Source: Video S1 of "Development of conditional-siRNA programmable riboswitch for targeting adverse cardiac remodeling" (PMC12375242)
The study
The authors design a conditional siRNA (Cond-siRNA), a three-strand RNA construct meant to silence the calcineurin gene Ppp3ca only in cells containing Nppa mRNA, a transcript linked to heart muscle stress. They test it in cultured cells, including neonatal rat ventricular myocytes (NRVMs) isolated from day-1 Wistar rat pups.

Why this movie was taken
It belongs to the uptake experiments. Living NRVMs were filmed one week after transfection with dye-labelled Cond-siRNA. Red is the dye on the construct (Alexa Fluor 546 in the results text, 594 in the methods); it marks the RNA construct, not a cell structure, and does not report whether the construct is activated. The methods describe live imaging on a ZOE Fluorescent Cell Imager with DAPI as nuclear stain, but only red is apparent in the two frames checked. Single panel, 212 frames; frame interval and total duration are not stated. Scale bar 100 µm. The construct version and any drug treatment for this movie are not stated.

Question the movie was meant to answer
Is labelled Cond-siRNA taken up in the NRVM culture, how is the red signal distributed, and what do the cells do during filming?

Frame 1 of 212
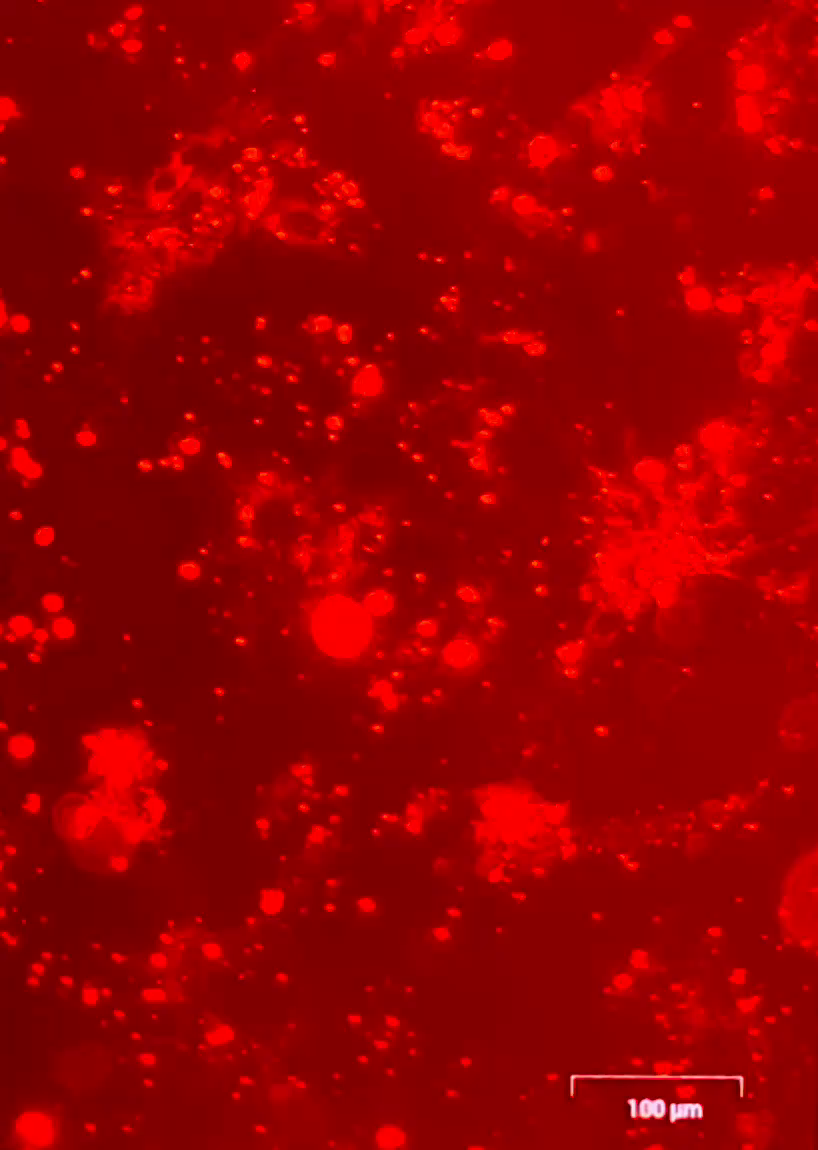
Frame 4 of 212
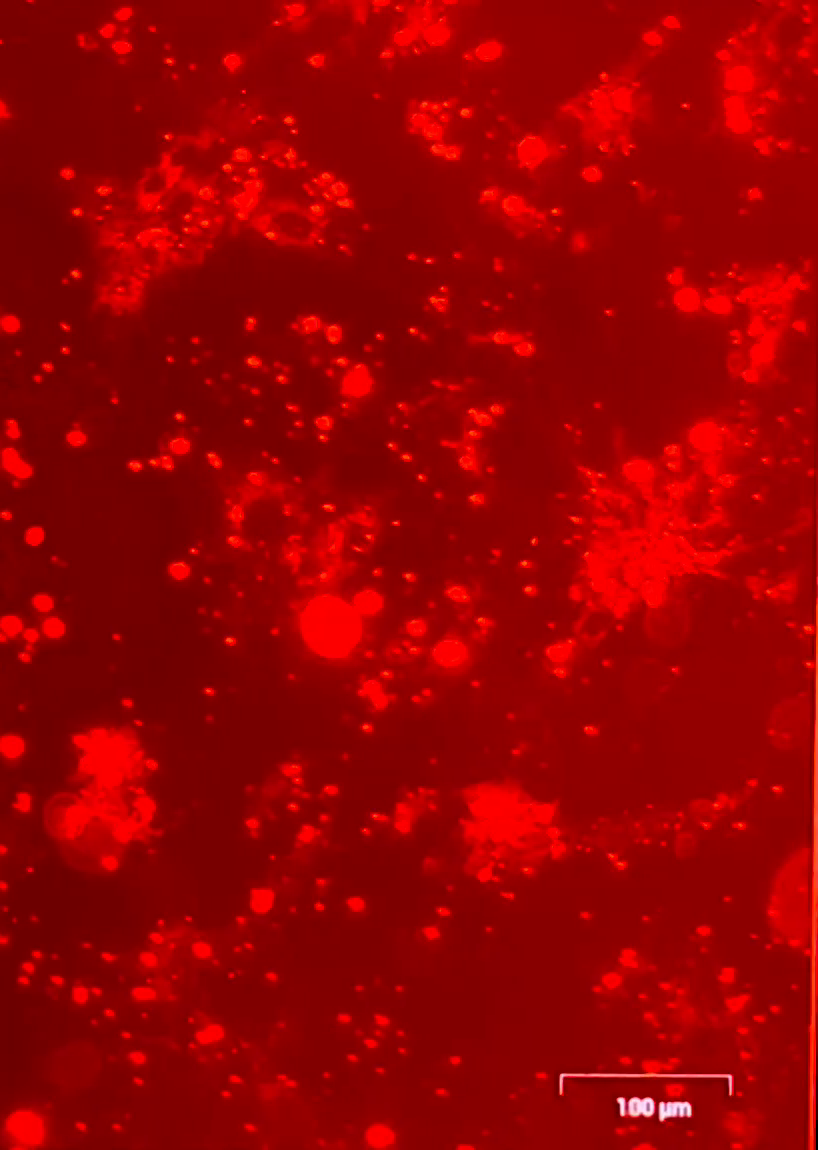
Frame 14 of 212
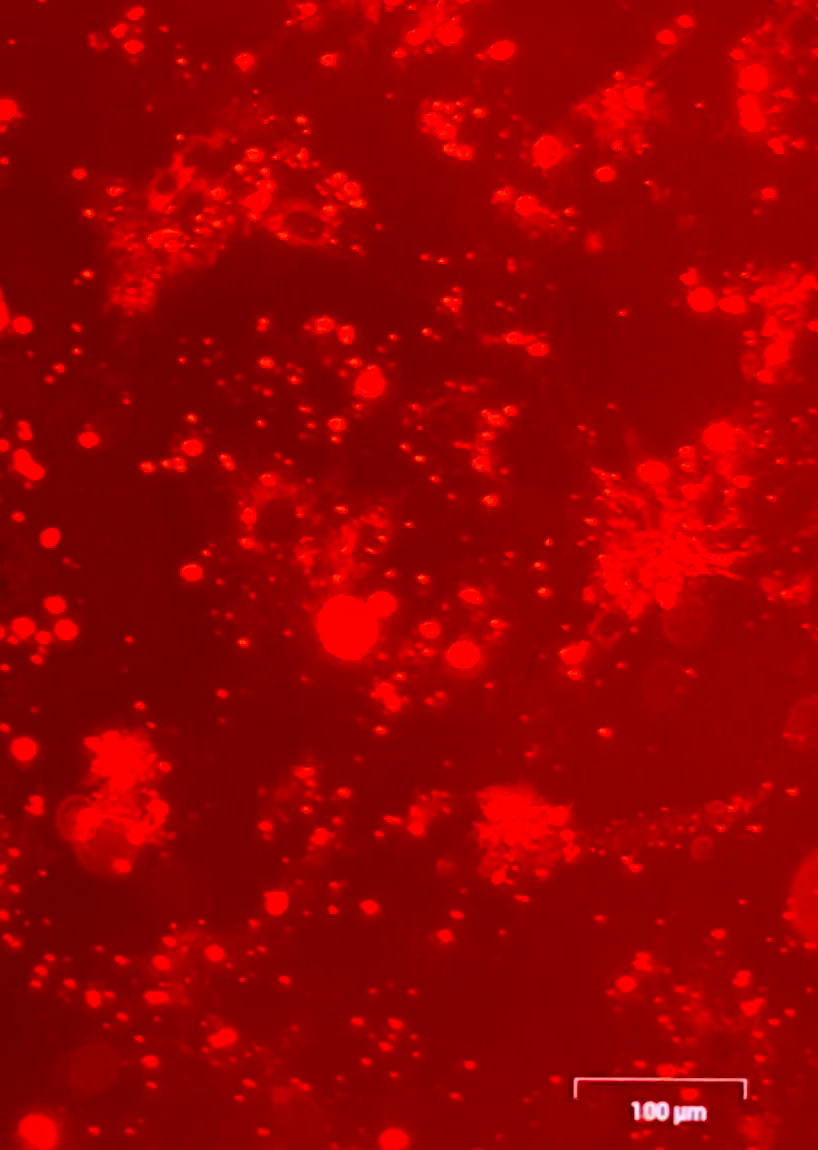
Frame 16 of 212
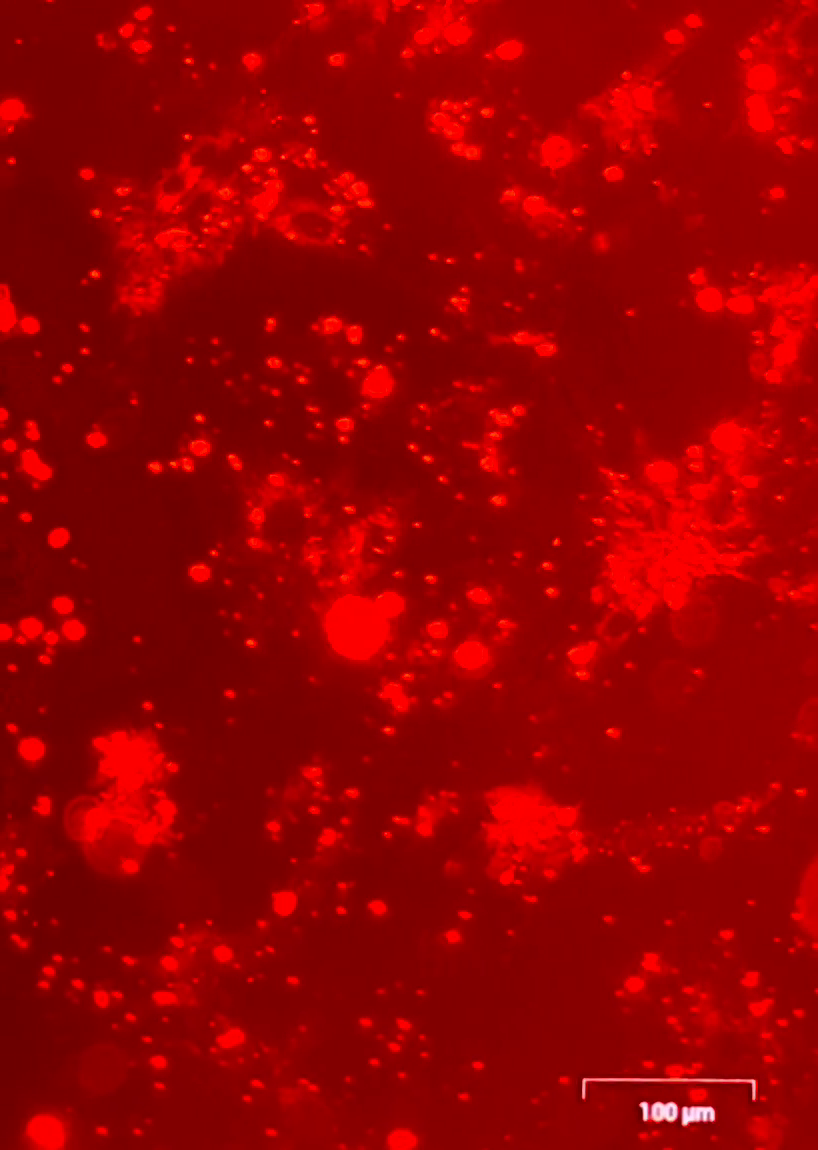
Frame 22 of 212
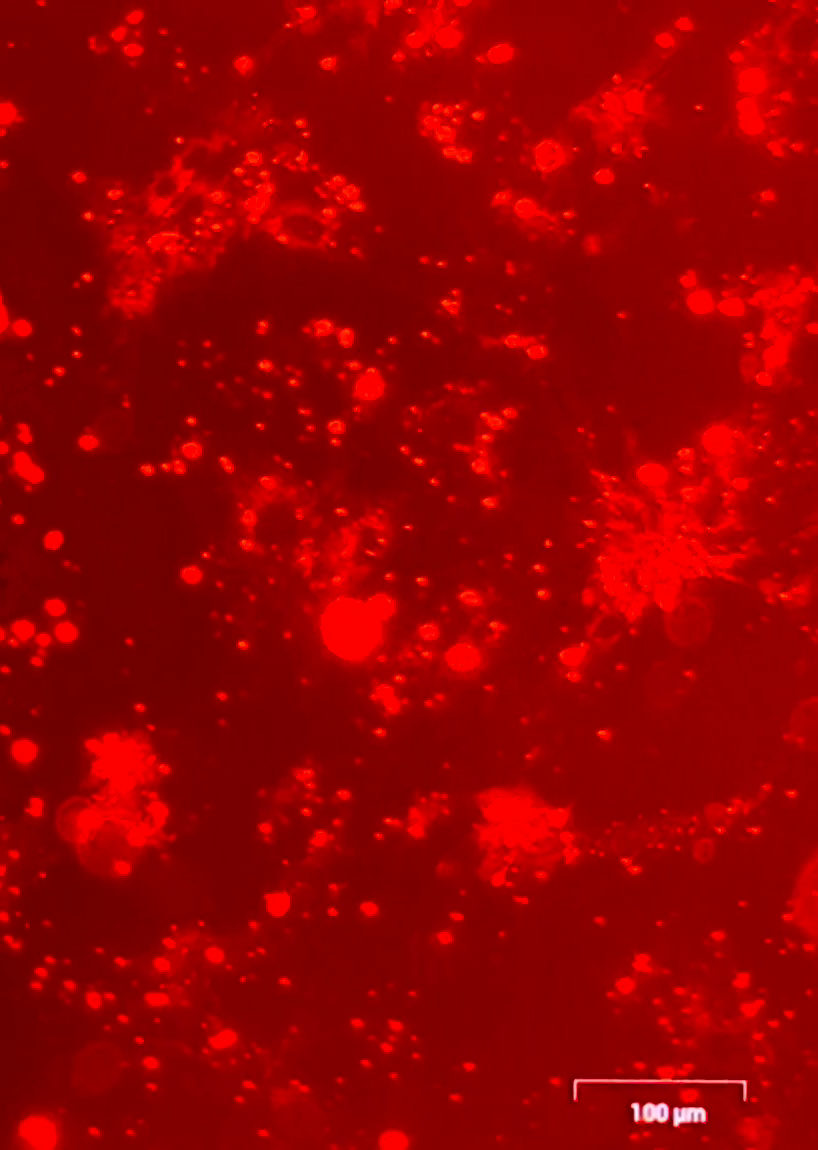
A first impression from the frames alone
Rounded label-bearing bodies slide one way past a stationary labelled layer, so total label includes a loosely held pool. Seen: relative to anchored puncta these separate bodies travel about 32-45 µm in the same general direction without recoil, while label around the dark ovals keeps its arrangement. Inference: slow medium flow carries rounded or dead cells, aggregates or droplets. This matters for the uptake question, because some of the brightest label is on material not firmly attached, and whole-field intensity or casual inspection would count it as uptake or read its motion as cell activity. The background does not mention this pool. Stage or recording drift cannot explain it, because the motion is relative to neighbouring label.

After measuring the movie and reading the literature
Loose glowing bodies drift over a beating layer
In one movie meant to show a red-labelled RNA drug inside beating heart cells, about a dozen red bodies are not held in place and drift one way, bigger ones mostly further, while almost all the compact bright red spots stay put and some attached label twitches with the heartbeat.

This culture contains two kinds of red material. Nearly all compact bright spots are fixed; a minority of bodies is loose and drifts. What the loose bodies are, and whether they carry RNA, was not tested: there is no wash, viability stain, unlabelled well or second movie.

The movie is a hand-filmed screen, so raw motion means nothing. After registration on 148 landmarks the scale bar stays within about 1.5 px, and anchored label moves a median 0.14 µm. Against that reference the four bodies the first reader named travel 30-45 µm, and ten more travel 3-63 µm, the two smallest distances being marginal. As a control, 62 of 66 trackable bright round bodies outside mover areas moved under 2 µm; the other four matched poorly.

Three features suggest passive carriage. Bigger bodies go further (Spearman 0.88, n=14), though the trend weakens to 0.72 among the ten larger ones, and size is confounded with height and blur. Heading rotates across the field (0.92, n=14; 0.79 in ten well-fitted tracks). The ten larger bodies advance at all 17 sampled steps, whereas the four small ones sometimes reverse. Seven of eight attached sites shift by 1.5-3 µm and return, correlated at 0.91-0.96: the beating named in the caption, and proof that recoil is detectable. Medium flow remains an inference, since there was no tracer.

The display refreshes only every 11-12 frames, so 212 frames hold about 19 independent images. Beat rate, elapsed time and speed are uncalibrated. Step size shows no consistent link to beating, but individual correlations range from -0.41 to +0.60, so a contribution from the beating layer is not excluded.

The uptake warning is fair but smaller than implied. Mover areas hold about 8% of above-background signal and 13% of saturated pixels, including fixed label beneath them. Only 3 of 72 compact bright bodies are verified movers, one being the largest saturated sphere. Attached label moving in synchrony supports association with the living layer, not internalisation.

The paper presents the movie as successful transfection and states no wash, viability stain or loose pool (Figures 2A, S4). That non-internalised label can inflate uptake is already known (PMC3599262) and controlled by rinsing and quenching (PMC6222501); another RNAiMAX study saw little extracellular signal (PMC3111359). New here is only this instance. I rate it real, probably passive and mundane: a caution for reading this movie.

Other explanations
1. Camera or stage drift, or registration error: excluded. Anchored marks move about 0.4 µm or less, scale bar fixed, 12 of 14 bodies move 7-63 µm. Under 1%.
2. Lens or parallax artefact of filming a screen: excluded. Neighbouring pixels of one displayed image cannot separate this way, and motion appears at display refreshes. Under 1%.
3. Active crawling of live cells: against it, common direction trend and size trend; for it, no flow tracer and no calibrated speed. At an assumed 25-30 frames/s, speeds would be several µm/s, far too fast, but that rate is not stated. 5%.
4. Beating-driven transport: step size against beat-state change gave r from -0.41 to +0.60 over 11 bodies with no consistent sign. D at +0.60 and H at -0.41 are not negligible, and about 19 samples undersample the beat, so a net streaming contribution is not excluded. 7%.
5. Focus change only: anchored puncta beside the movers keep position; bodies gain or lose rings, so small height changes probably accompany lateral travel. Under 2%.

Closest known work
PMC3599262 (opened), nearest: adsorbed fluorescent particles inflate uptake measured by global fluorescence, and thorough rinsing may not remove them. Same: total fluorescence is not uptake. Differs: silica particles adsorbed to cells, no drifting bodies.
PMC6222501 (opened): oligonucleotides delivered with RNAiMAX and other reagents were washed three times and quenched because of non-specific surface binding. Same: recognised confounder. Differs: no loose bodies or motion.
PMC3111359 (opened): labelled siRNA with RNAiMAX in smooth muscle cells, only minimal extracellular signal; goes against assuming a large extracellular pool in general.
PMC9968291 (not opened, abstract only): cytosolic delivery of labelled siRNA; a different limit.
What is left as new: only that this particular movie contains a drifting red minority. No paper on drifting cells in a dish was found; that this is ordinary is established knowledge, not a citation.

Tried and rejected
Raw-frame motion rejected: the whole screen moves. First script failed on syntax. Stepwise transport rejected: the staircase is screen refresh. Beat period not claimed: the apparent ~31-frame peak may be aliased. 'Bright label is mostly loose' rejected: 3 of 72 compact bright bodies are verified movers. My own earlier count of 5 of 72 was position-based; two are stationary (0.6 and 0.3 µm), corrected here. 'Same general direction' refined: P and N do not fit it. 'No recoil' narrowed to ten larger bodies. Mover R rejected as untracked. Beating plots in a check swapped row and column, so most panels showed wrong landmarks; redone in checks.

